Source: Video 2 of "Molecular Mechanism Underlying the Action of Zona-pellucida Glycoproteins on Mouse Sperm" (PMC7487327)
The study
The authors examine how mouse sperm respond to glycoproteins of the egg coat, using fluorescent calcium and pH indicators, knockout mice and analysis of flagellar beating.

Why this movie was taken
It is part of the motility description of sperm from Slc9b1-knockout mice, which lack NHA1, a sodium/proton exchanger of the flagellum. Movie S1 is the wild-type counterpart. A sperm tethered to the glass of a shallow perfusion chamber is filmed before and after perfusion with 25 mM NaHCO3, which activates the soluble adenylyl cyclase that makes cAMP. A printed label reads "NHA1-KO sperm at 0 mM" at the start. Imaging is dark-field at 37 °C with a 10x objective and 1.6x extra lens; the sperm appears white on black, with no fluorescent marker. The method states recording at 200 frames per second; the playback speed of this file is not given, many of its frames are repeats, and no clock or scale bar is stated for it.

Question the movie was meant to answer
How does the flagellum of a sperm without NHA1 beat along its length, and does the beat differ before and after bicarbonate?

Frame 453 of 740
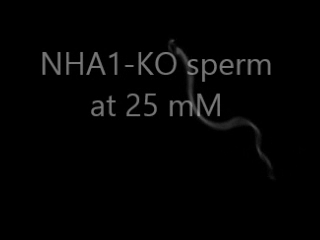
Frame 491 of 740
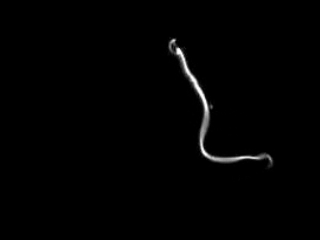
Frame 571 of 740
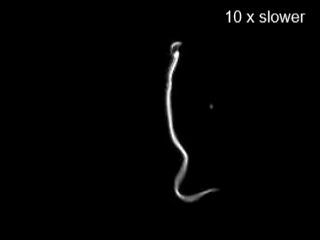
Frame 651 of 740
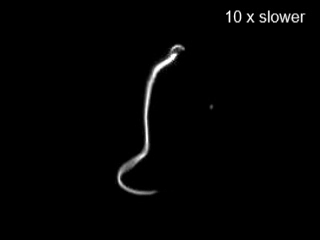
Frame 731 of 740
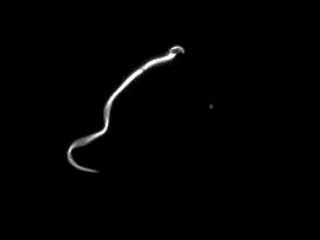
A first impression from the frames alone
Bends of one direction repeatedly catch as a sharp corner at the same point of the principal piece, and the corner is already there at fade-in. Seen: bends of one direction become an angular corner at nearly the same place along the tail. My rough tracings put it at about 56-60% of tail length in frames 449, 521, 571, 630, 651, 684, 731 and 739. The notes describe holds at 471-477, 519-525, 623-635 and 681-687, followed by release, while basal bends slid past this site. The corner is already in the first visible beat of the clip (449), so it does not develop during the clip. Established knowledge: bends in a mouse sperm tail normally travel continuously. Inference: a segment that pins one bend direction more than the other is not simply stiff. It could be locally pre-bent, cracked in the fibrous sheath or a doublet-linked structure, or inhibited on one side. A bicarbonate effect, damage during the unseen perfusion, or a different cell are all possible.

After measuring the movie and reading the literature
One-way hinge halfway down one sperm tail
In the second clip of one mutant mouse sperm, bends of one direction stop and sharpen at the same spot about 58% of the way along the tail in 5 of 11 beats, while no opposite bend meets the same test there, and neither does any bend in the first mutant clip or in the wild-type movie.

The cause of what follows is untested: there is one knockout movie, no second knockout cell, no microscopy of structure and a cut at the perfusion.

Bends in a mouse sperm tail normally start near the head and slide to the tip. In the 25 mM bicarbonate clip of this NHA1-knockout sperm, one direction of bend often does not. I traced every kept frame and mapped curvature along the tail against time. One curvature sign leaves a vertical streak about 106 px from the head base, 58% of tail length. A strict test, blind to position, finds bends held there in 5 of 11 beats. It finds 0 holds of opposite bends in that clip and 0 at that site in this movie's first clip or in either wild-type clip. In 10 of 11 beats the sharpest point lies at the site by median position, so the place is more regular than the hold. The first reader's observation is confirmed, including all four holds listed and the corner at fade-in.

Some measurements cut the other way. Six beats have no strict hold. Opposite bends may slow just beyond the site (n=8). The total bend angle is ordinary, only more concentrated, and there is no bright scar. A simpler curvature threshold fires in all clips and does not discriminate.

The corner keeps its arc length as the tail sweeps the field, so a catch on glass or on the speck is unlikely. The beat frequency is the same on both sides. The simplest inference is a local hinge yielding to bends concave away from the head hook. Late motor switching on one side, or an out-of-plane twist, is not excluded.

Length and the annulus mark suggest, without proving, that both knockout clips show one cell. If so, the hinge arose during the unseen perfusion, and damage is an ordinary possibility. The cell also failed to speed up (11.6 to about 11.2 Hz), unlike the wild-type example and the paper's knockout average.

The paper reports a stiff midpiece and fast distal tail, not a corner; its own knockout overlay with bicarbonate shows none obvious. Fig. 4C has an unexplained peak and drop near 70 um that resembles this cell only loosely. The nearest paper opened, on Slc22a14 knockout sperm, describes standing folds at the annulus. What remains new is a one-sided, within-beat hold in the mid principal piece, in one cell. Re-tracing the authors' raw knockout recordings would decide whether it is more than a curiosity.

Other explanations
1. Local regulatory fault (late dynein switching on one side), about 23%. For: one-sided, reversible, not in every beat. Against: very narrow zone, flanks beat at one frequency. No test here separates it from a hinge.

2. Out-of-plane twist seen in projection, about 12%. For: single view, ribbon-like blur in the distal tail. Against: sharp corner at changing tail orientations. Untested: no depth information.

3. External catch on glass or on the speck, about 5%. Against: arc length stays fixed while image position changes; the speck lies proximal to the corner at 471-477 and is far away in later holds.

4. Tracing, frame-blending or compression artefact, about 2%. Against: visible by eye, sign-specific, 0 holds at the site in three clips processed alike, same 5 holds at two smoothings.

5. Ordinary bicarbonate waveform, about 3%. Against: 0 holds in WT 25 mM. This KO cell did not speed up (11.6 to about 11.2 Hz) while the WT cell did (9.8 to 17.6 Hz), so a bicarbonate response in it is not shown.

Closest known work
Nearest opened: PMC5095606 (Slc22a14 KO mouse): most sperm have hairpin or V-shaped flexure at the midpiece-principal piece boundary, partly osmotic. Same: local angulation of the tail. Different: there a standing fold at the annulus; here a corner made and released within a beat, in one direction, at 58% of the tail. What is left as new is that site and that within-beat, one-sided hold, in one cell.

Also opened: PMC11094962 (Tex44 KO) and PMC7827751 (Cabs1 KO): folds or bends at the same junction, not mid principal piece. PMC5362262 (CatSperz null): rigid from midpiece to midway down the principal piece, many tails bent anti-hook; similar boundary and direction, but a stiff region, not a hinge. PMC10061002 (Ciona calaxin inhibition): a bend forms and fails to propagate; regulatory precedent in demembranated ascidian sperm. PMC4823964 (Nha1 cKO): normal morphology and flagellar structure. PMC8159377 and PMC6357160 (tethered mouse sperm, SpermQ): no held corner in the passages read.

Not opened: PMC5680276 (abstract mentions buckling), PMC3854790 (CRIS, beat asymmetry).

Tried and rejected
First tracing failed on the wild-type background and gave unstable lengths; replaced by head-anchored tracing. My earlier claim that the hold recurs in essentially every beat came from a curvature-threshold run that also fires in all controls; replaced by the strict hold test, 5 of 11. Tested without support: brightness scar, abnormal total angle, frequency change across the site. Phase-plateau analysis was completed only for KO0 and is not used (a check crashed).

